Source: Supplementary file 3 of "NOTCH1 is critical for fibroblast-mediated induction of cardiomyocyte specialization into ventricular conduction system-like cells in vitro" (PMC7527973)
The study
The authors isolate ventricular cardiomyocytes and cardiac fibroblasts from one-day-old Wistar rats. They grow cardiomyocytes with fibroblasts, or in fibroblast-conditioned medium, and test whether this affects specialization towards ventricular conduction system cells. Cardiomyocyte-only cultures and co-cultures with adipose-derived mesenchymal stem cells serve as controls.

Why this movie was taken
The file has no descriptive caption and the available text does not cite it, so its purpose is unsure. It shows one panel of a dense cell layer, apparently unstained and in phase-contrast-type transmitted light; the purple-brown tint is not stated to be a marker. It is probably a live view of one of the study's cultures, but which one (cardiomyocyte-enriched, mixed, or part of a delimited co-culture) is unknown. Functional analyses of the delimited co-cultures were done 7 days after plating; the age of this culture is not given. No clock, scale bar or label is visible in the frames supplied; frame interval and scale are unknown.

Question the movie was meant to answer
Not stated; probably, what do the living cells in this culture look like, and what movement, if any, do they show?

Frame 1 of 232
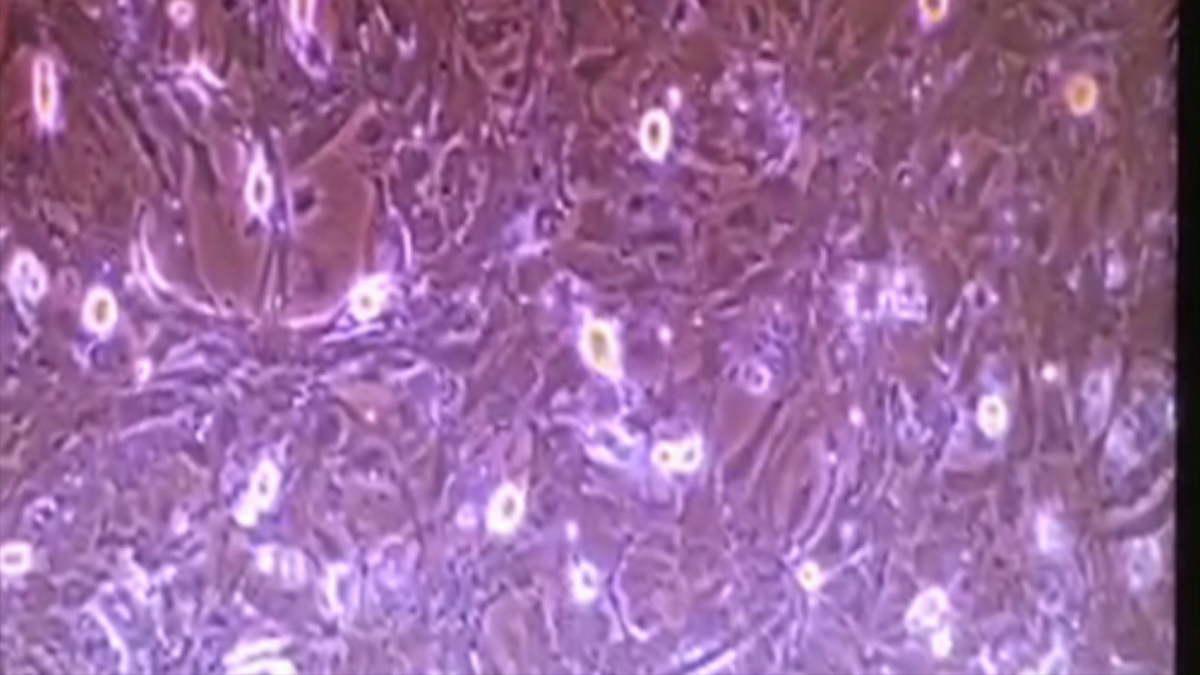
This is a crowded sheet of cells cultured from newborn rat ventricle, in which cardiomyocytes and fibroblasts probably lie together, though no marker identifies either here. In neonatal cultures, cardiomyocytes attach, rebuild their myofibrils and often beat spontaneously: depolarization opens L-type calcium channels, calcium released from the sarcoplasmic reticulum engages actin and myosin, and gap junctions pass the excitation on so that neighbours shorten together. Fibroblasts do not beat; they spread, proliferate, lay down matrix and secrete factors. The study asks whether those cells or their secretions push cardiomyocytes toward the conduction-system fate, and a live view could show whether the layer contracts, and how coherently.

At this moment the cells have attached and spread until almost no bare substrate remains. Thin, flat cells form broad smooth areas, and elongated cells line up in bundles, notably beneath a large flat area with a taut-looking curved edge, which suggests the layer carries tension. Thicker, granular clusters among them are plausible cardiomyocyte groups. Scattered round, strongly refractile cells sit on the layer; they are loosely attached and could be dying, dividing or never spread, since contrast comes only from thickness and refractive index. One still frame cannot show beating.

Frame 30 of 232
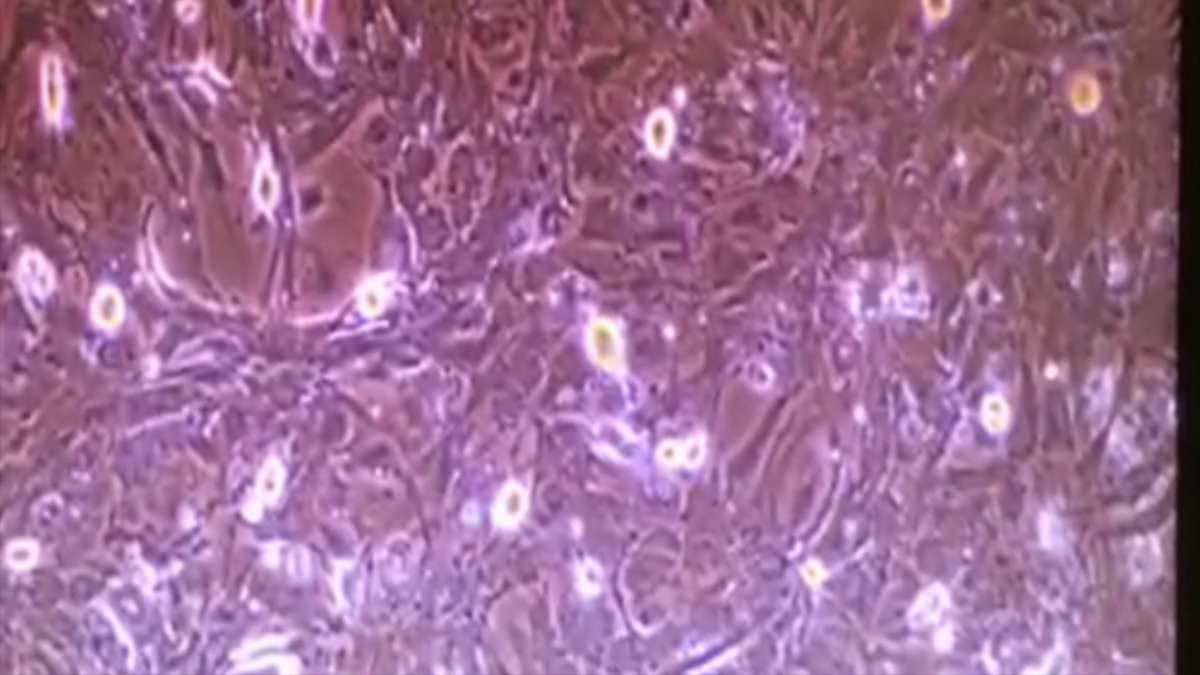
Patches of the cell layer are already beating, weakly but regularly, so working cardiomyocytes must be among these cells. Once the slow drift shared with the panel's border is allowed for, groups of granular cells swing out and back about every eight frames. The clearest lie beside the large flat area, below the upper granular cluster, and under the paired round cells. The patch below the upper cluster reaches one end of its swing near frames 3, 12, 20 and 29. The movement is tiny, only a few percent of a round cell's width, so it is easily lost in the drift by eye.

Only cardiomyocytes would be expected to produce such a rhythm: each action potential admits calcium, triggers further release from the sarcoplasmic reticulum, and lets actin and myosin shorten the cell before calcium is pumped away. The large flat area and its curved margin do not follow the rhythm, and nor do several isolated round cells. These are probably non-contractile or too firmly anchored to be dragged. No round cell visibly divides, spreads or detaches.

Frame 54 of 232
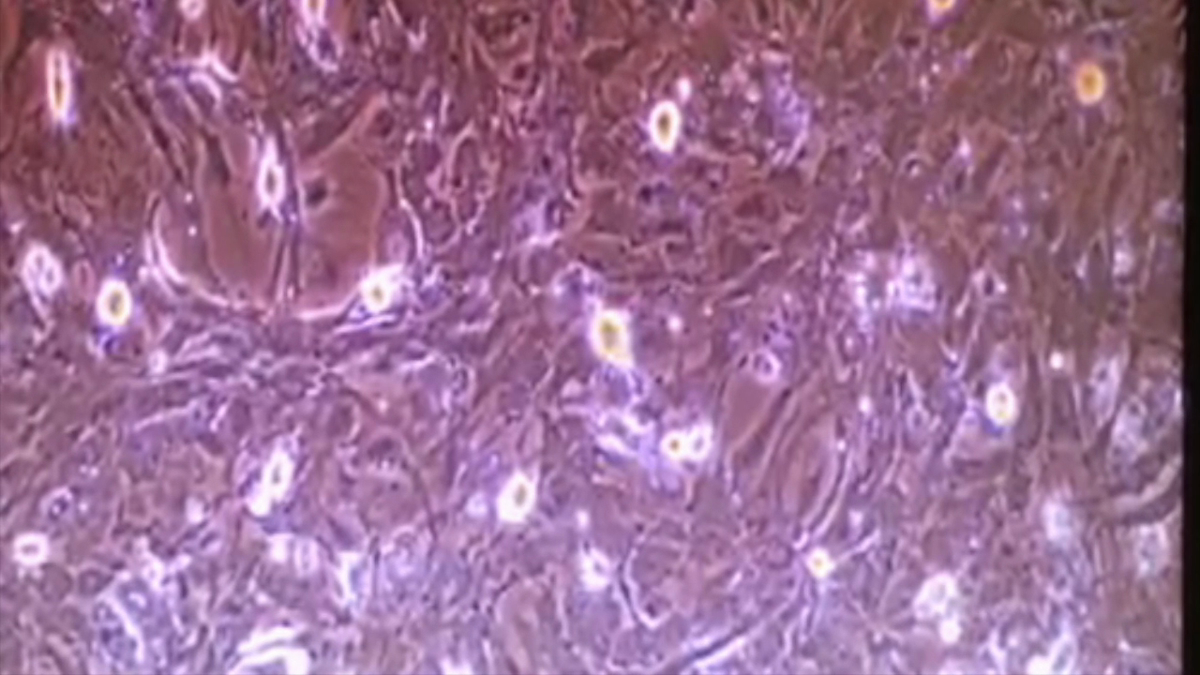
The layer keeps beating through this interval, with about three more cycles of small outward and return movement. Below the upper granular cluster, cells reach one end of their swing near frames 37, 45 and 54, the same spacing as before. The granular cells beside the large flat area and the cells around the paired round cells follow the same rhythm. The slower drift and tilt of the whole sheet, shared with the border, is camera movement and does not repeat with the beat.

A steady interval suggests a pacemaker, one cell or a small group that depolarizes spontaneously after each recovery, driving the others. If the file plays near 25–30 frames per second, the rate would be roughly 180–215 beats per minute, faster than the 129 per minute reported in one set of neonatal rat cultures (PMC3440323), but the true frame interval is unknown. The paired round cells are carried a little with each beat yet stay side by side, which fits passive tugging by cells around or beneath them and gives no evidence of completing a division.

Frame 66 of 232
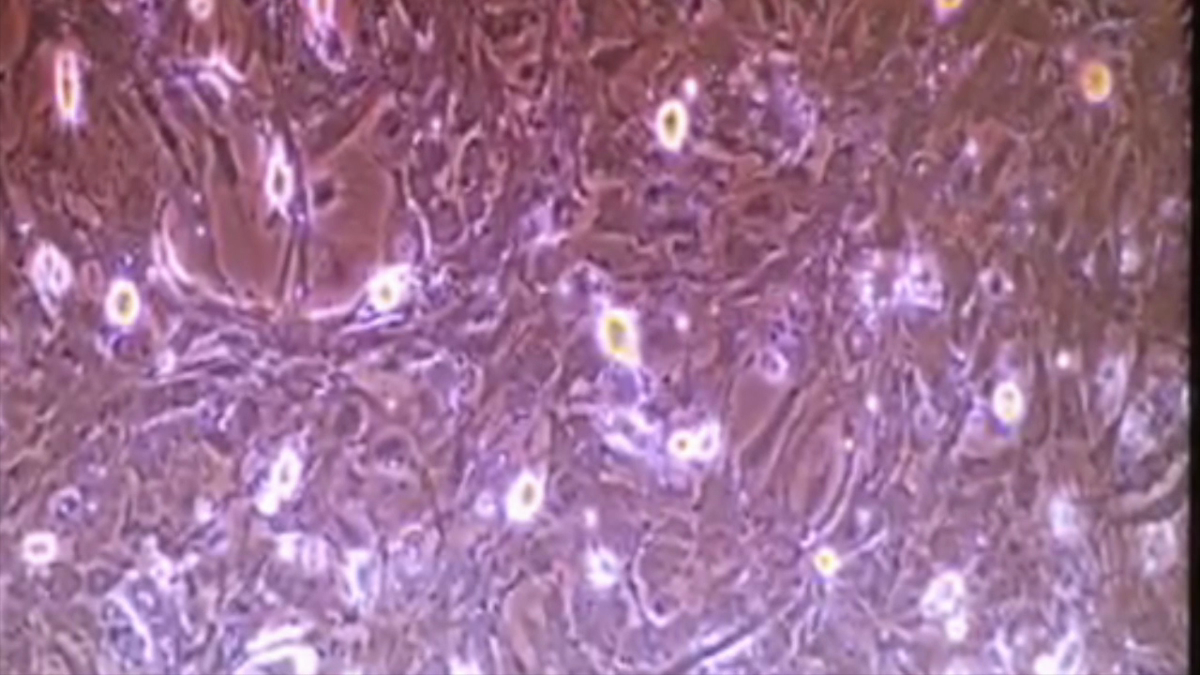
The layer completes between one and two more beats in this short stretch. The patch below the upper granular cluster reaches one end of its swing near frame 62. Cells around the pair of round cells and beside the large flat area also move and return, while the flat area's curved margin and several isolated round cells show only the drift shared with the panel's border.

Neighbouring places therefore differ mechanically: some swing with the beat and others, one or two cells away, hardly move. That would be expected if cardiomyocytes lie in patches among spread, strongly attached cells, probably fibroblasts, whose adhesions absorb the pull before it travels far. Cardiomyocytes that fire but shorten very little could look equally still. The elongated cells below the flat area keep their alignment and spacing.

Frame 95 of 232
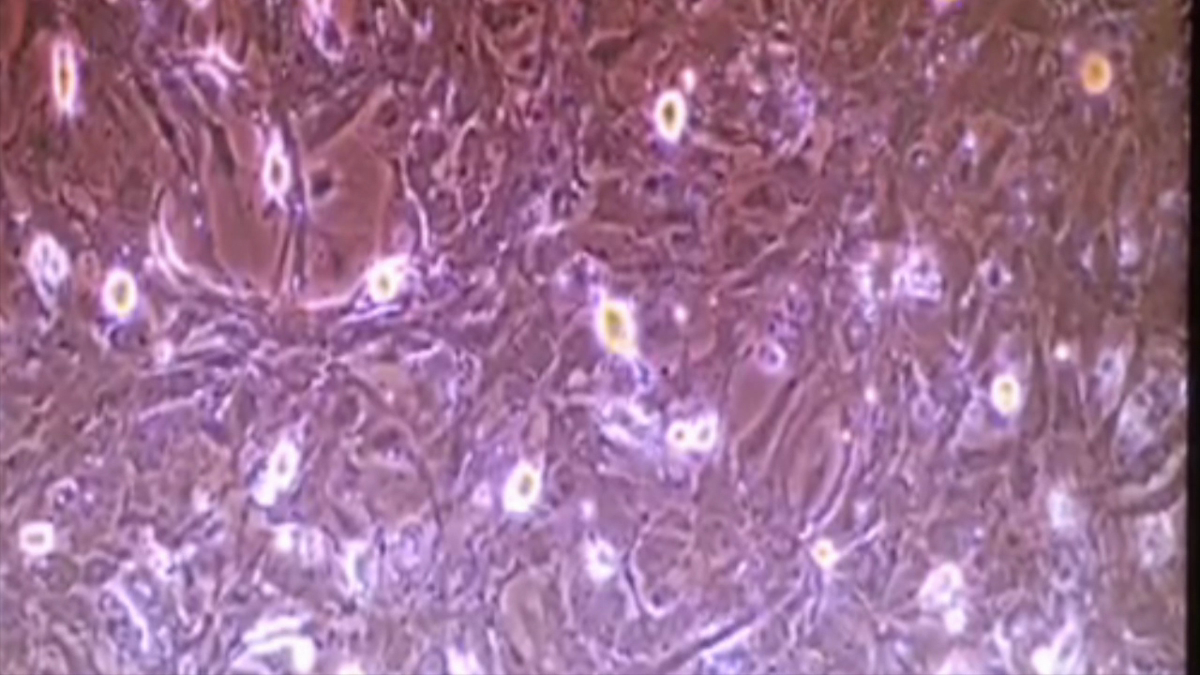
The layer keeps its rhythm for three to four more beats, without a visible pause. The patch below the upper granular cluster reaches one end of its swing near frames 70, 78, 86 and 95, and the tissue just beneath the small round cell with converging processes moves especially clearly. The pair of round cells and the granular cells beside the large flat area keep the same beat.

At any one moment these patches move in different directions, some of them opposite. Camera shake would carry them all one way, whereas cells shortening at several sites pull each piece of the sheet toward its own contractile neighbours. Which cells shorten and which are dragged cannot be told from movement this small. A firing cell that shortens too weakly would also be missed, as could happen with conduction-type cells, which are specialized for signalling more than contraction (PMC13456447); nothing here identifies such cells. The drift shared by the whole field is separate and slower, and none of the round cells divides, spreads or detaches.

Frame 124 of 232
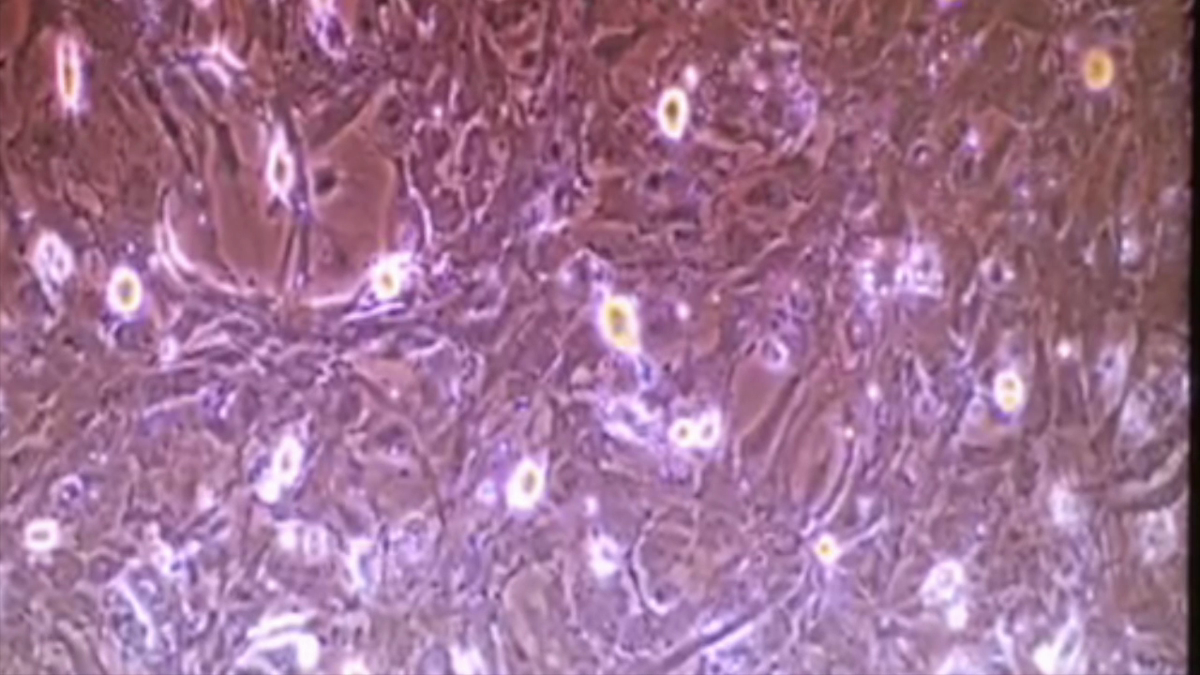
Past the halfway point the patches still beat together, three to four times in this interval, at the spacing seen before. The patch below the upper granular cluster turns near frames 103, 111 and 120, and the tissue around the paired round cells and beside the large flat area turns within about one frame of the same moments, allowing for the opposite direction of some pulls. The smooth shift across the sheet, larger away from the border, is a change of camera angle, and the taut margin of the flat area keeps its curve.

Patches separated across much of the field and paced independently would be expected to drift out of step. Their constant timing implies coupling, most likely excitation passed from cell to cell through gap junctions, as confluent neonatal cardiomyocytes in other cultures synchronize and beat together (PMC5943481). Mechanical pulling between patches could contribute. The spacing of frames is too coarse to show reliably where the beat starts or which way it travels.

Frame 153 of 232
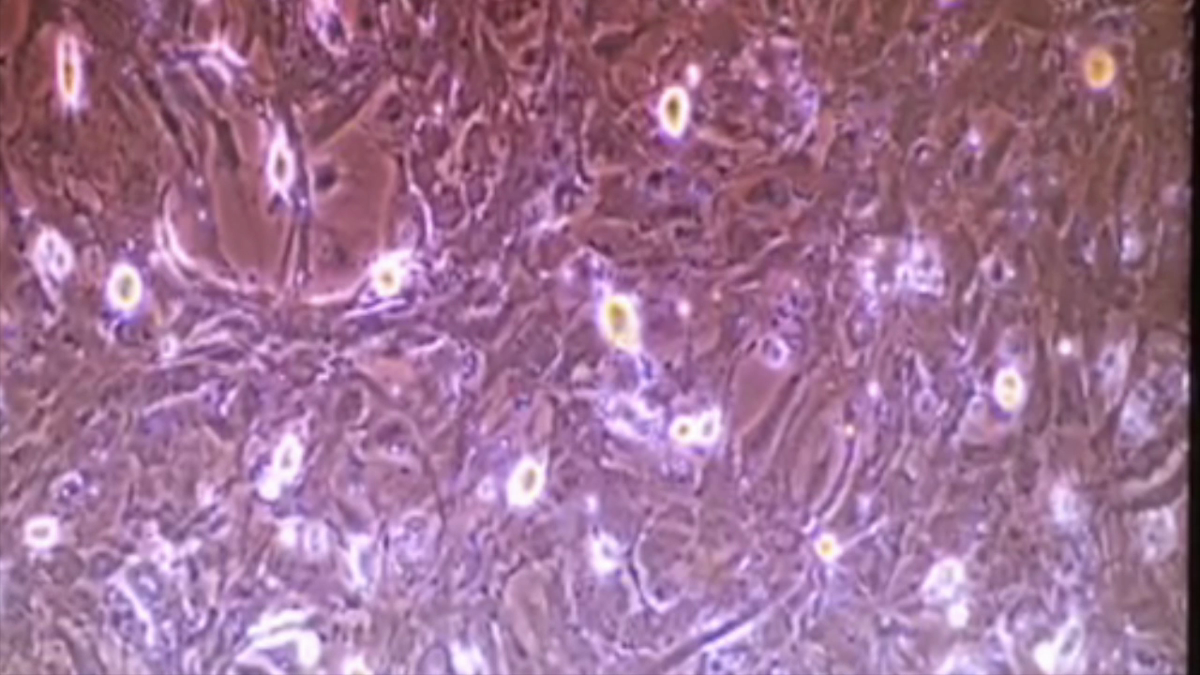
The layer beats on, three to four times in this interval. The patch below the upper granular cluster reaches one end of its swing near frames 128, 136, 145 and 153. Over most of the interval the whole sheet also moves slowly sideways and back with the panel's border. That is camera motion and not the beat: it spans several cycles and carries all cells alike, whereas the beat moves some patches and leaves others nearly still.

The curved bundle beside the granular cells near the border takes part, with a small movement in time with the distant patches, so excitation or pull reaches this side of the layer as well. The isolated round cell a little further in does not follow the rhythm, which fits a loosely sitting cell over tissue that hardly shortens. The round cells neither spread, divide nor detach; if playback is near real time, that says little about their health, because those processes take minutes to hours.

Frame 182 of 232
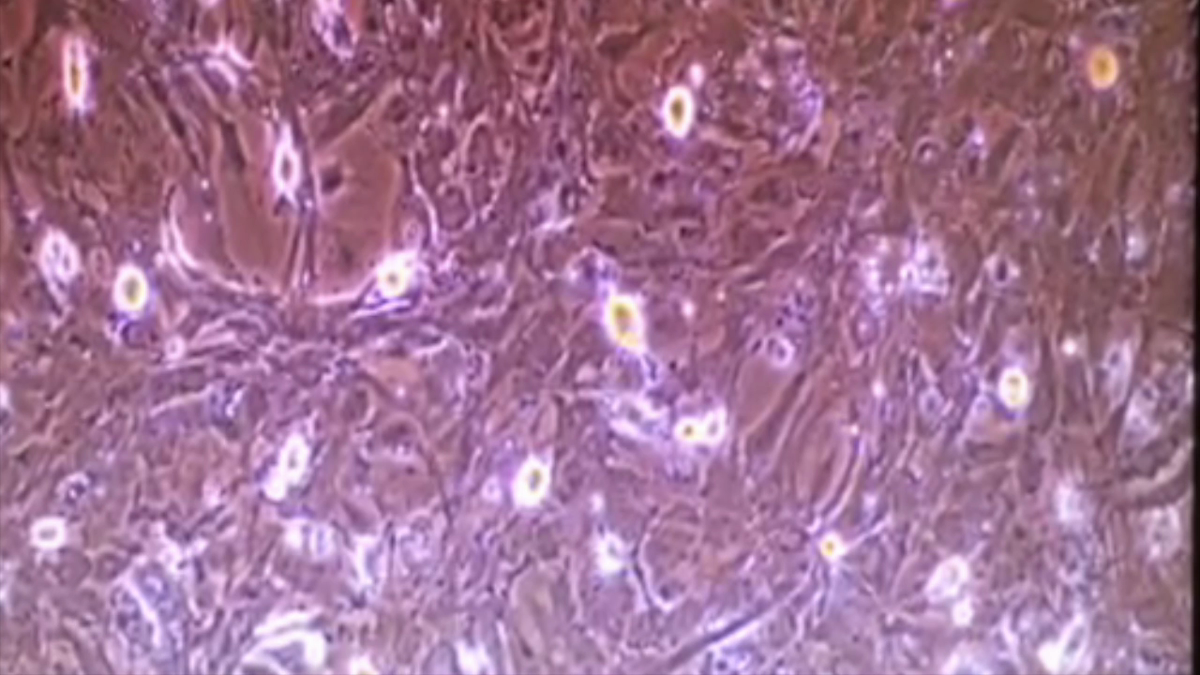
The layer keeps beating, with three to four further cycles and no missed beat apparent. The patch below the upper granular cluster turns near frames 160, 169 and 177, and the cells around the paired round cells and beside the large flat area keep step. The flat area's margin still holds its curve and shows no rhythm of its own, and the slight shift of the whole sheet with its border is camera drift.

The beat is regular yet weak and patchy, as expected if contractile cells are shared out among cells that do not shorten. Fibroblasts could produce this by resisting the pull mechanically. In other co-cultures, coupled myofibroblasts also load cardiomyocytes electrically, partly depolarizing them (PMC7113375) and slowing conduction (PMC5081362). Nothing here shows such coupling directly, but whatever separates the patches does not stop them keeping the same time.

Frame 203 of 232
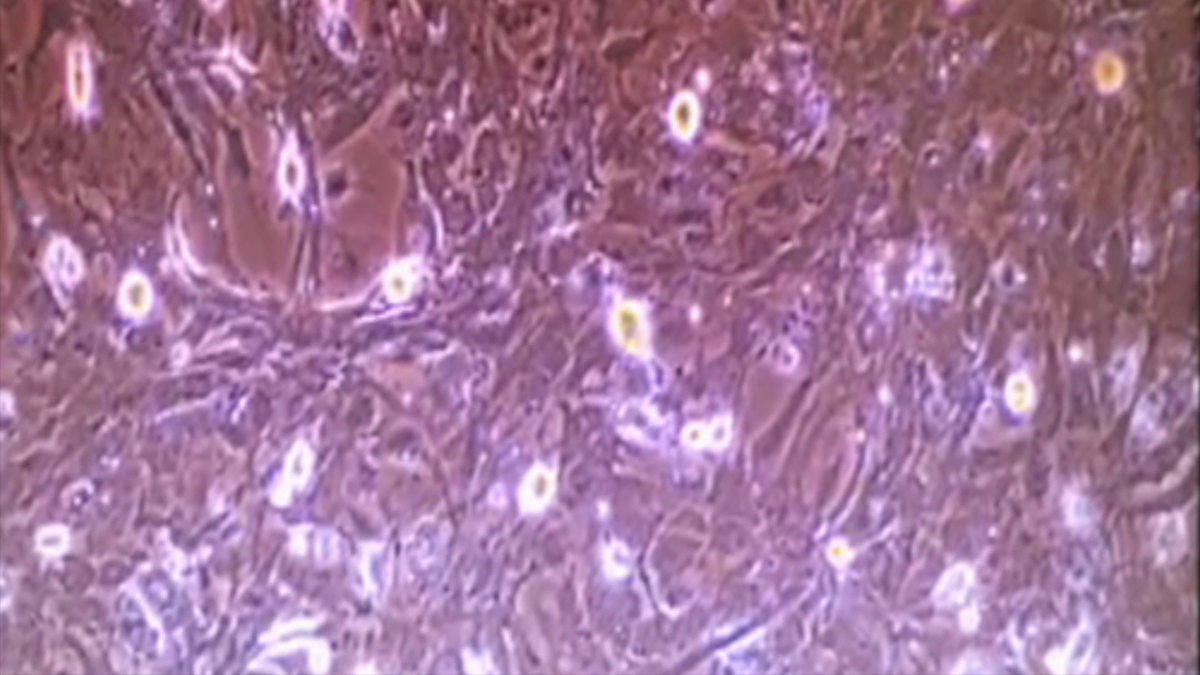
The layer beats two to three more times while the whole field moves one way and then further back. The patch below the upper granular cluster reaches one end of its swing near frames 186, 194 and 202, so the rhythm carries on through this camera movement. The tissue around the paired round cells is tugged about as strongly as before, and cells beside the large flat area follow as well.

Around frame 197 the paired round cells become more evenly ringed and the small round cell where thin processes converge changes the look of its centre. This is not the beat: the change comes as one abrupt step, affects both places together, and largely stays for several frames instead of recurring every eight. A small focus shift is the likeliest cause, since refractile cells change their ring with focus. The pair is still moved by the beat but gives no evidence of division.

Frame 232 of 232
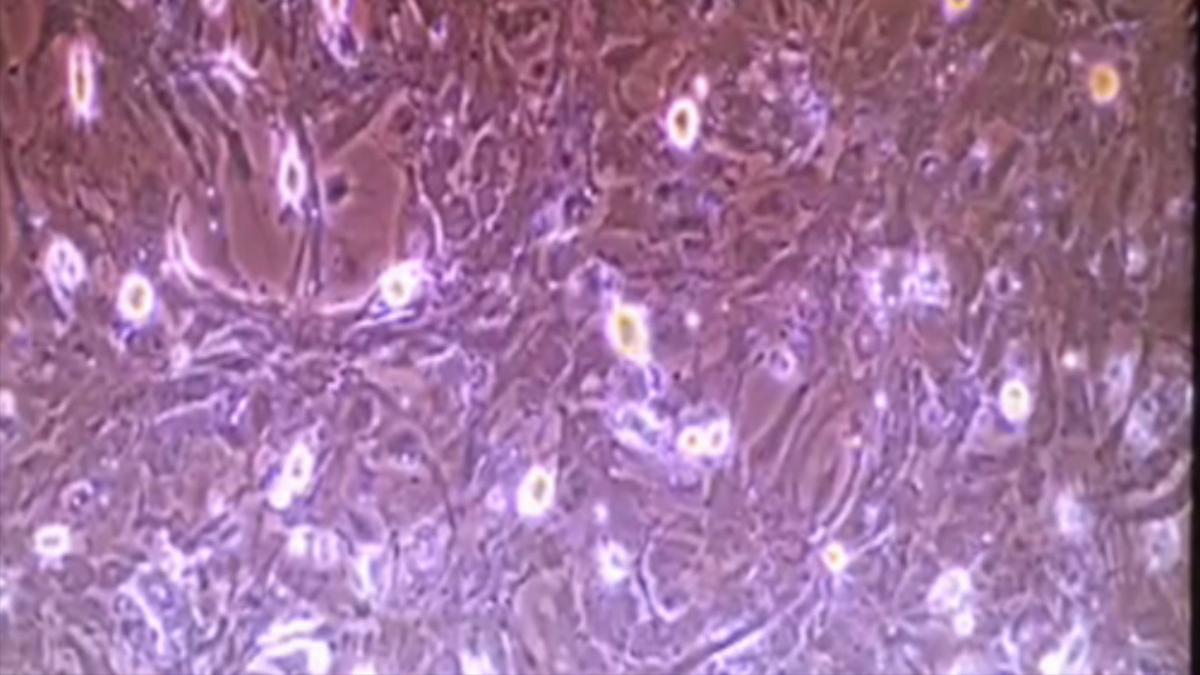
The cell layer ends the movie still beating, with three to four cycles in this interval at the same spacing as before. The patch below the upper granular cluster turns near frames 211, 219 and 227, and the movement beneath the small round cell with converging processes and around the paired round cells remains clear. The remaining drift of the sheet follows the panel's border. The paired round cells lose some of their evenly ringed look but stay side by side, so that change is probably optical and not a division.

Across the movie the layer completes about 28 small, regular beats, one every 8.3 frames, without an obvious change in strength or rate. It behaves like a confluent sheet in which patches of coupled cardiomyocytes share one rhythm among cells that hardly move. The rhythm shows that some cells are excitable and contract. It does not show whether any are moving toward the conduction-system fate, which needs markers and electrical recording, nor the true rate, because the frame interval is unknown.

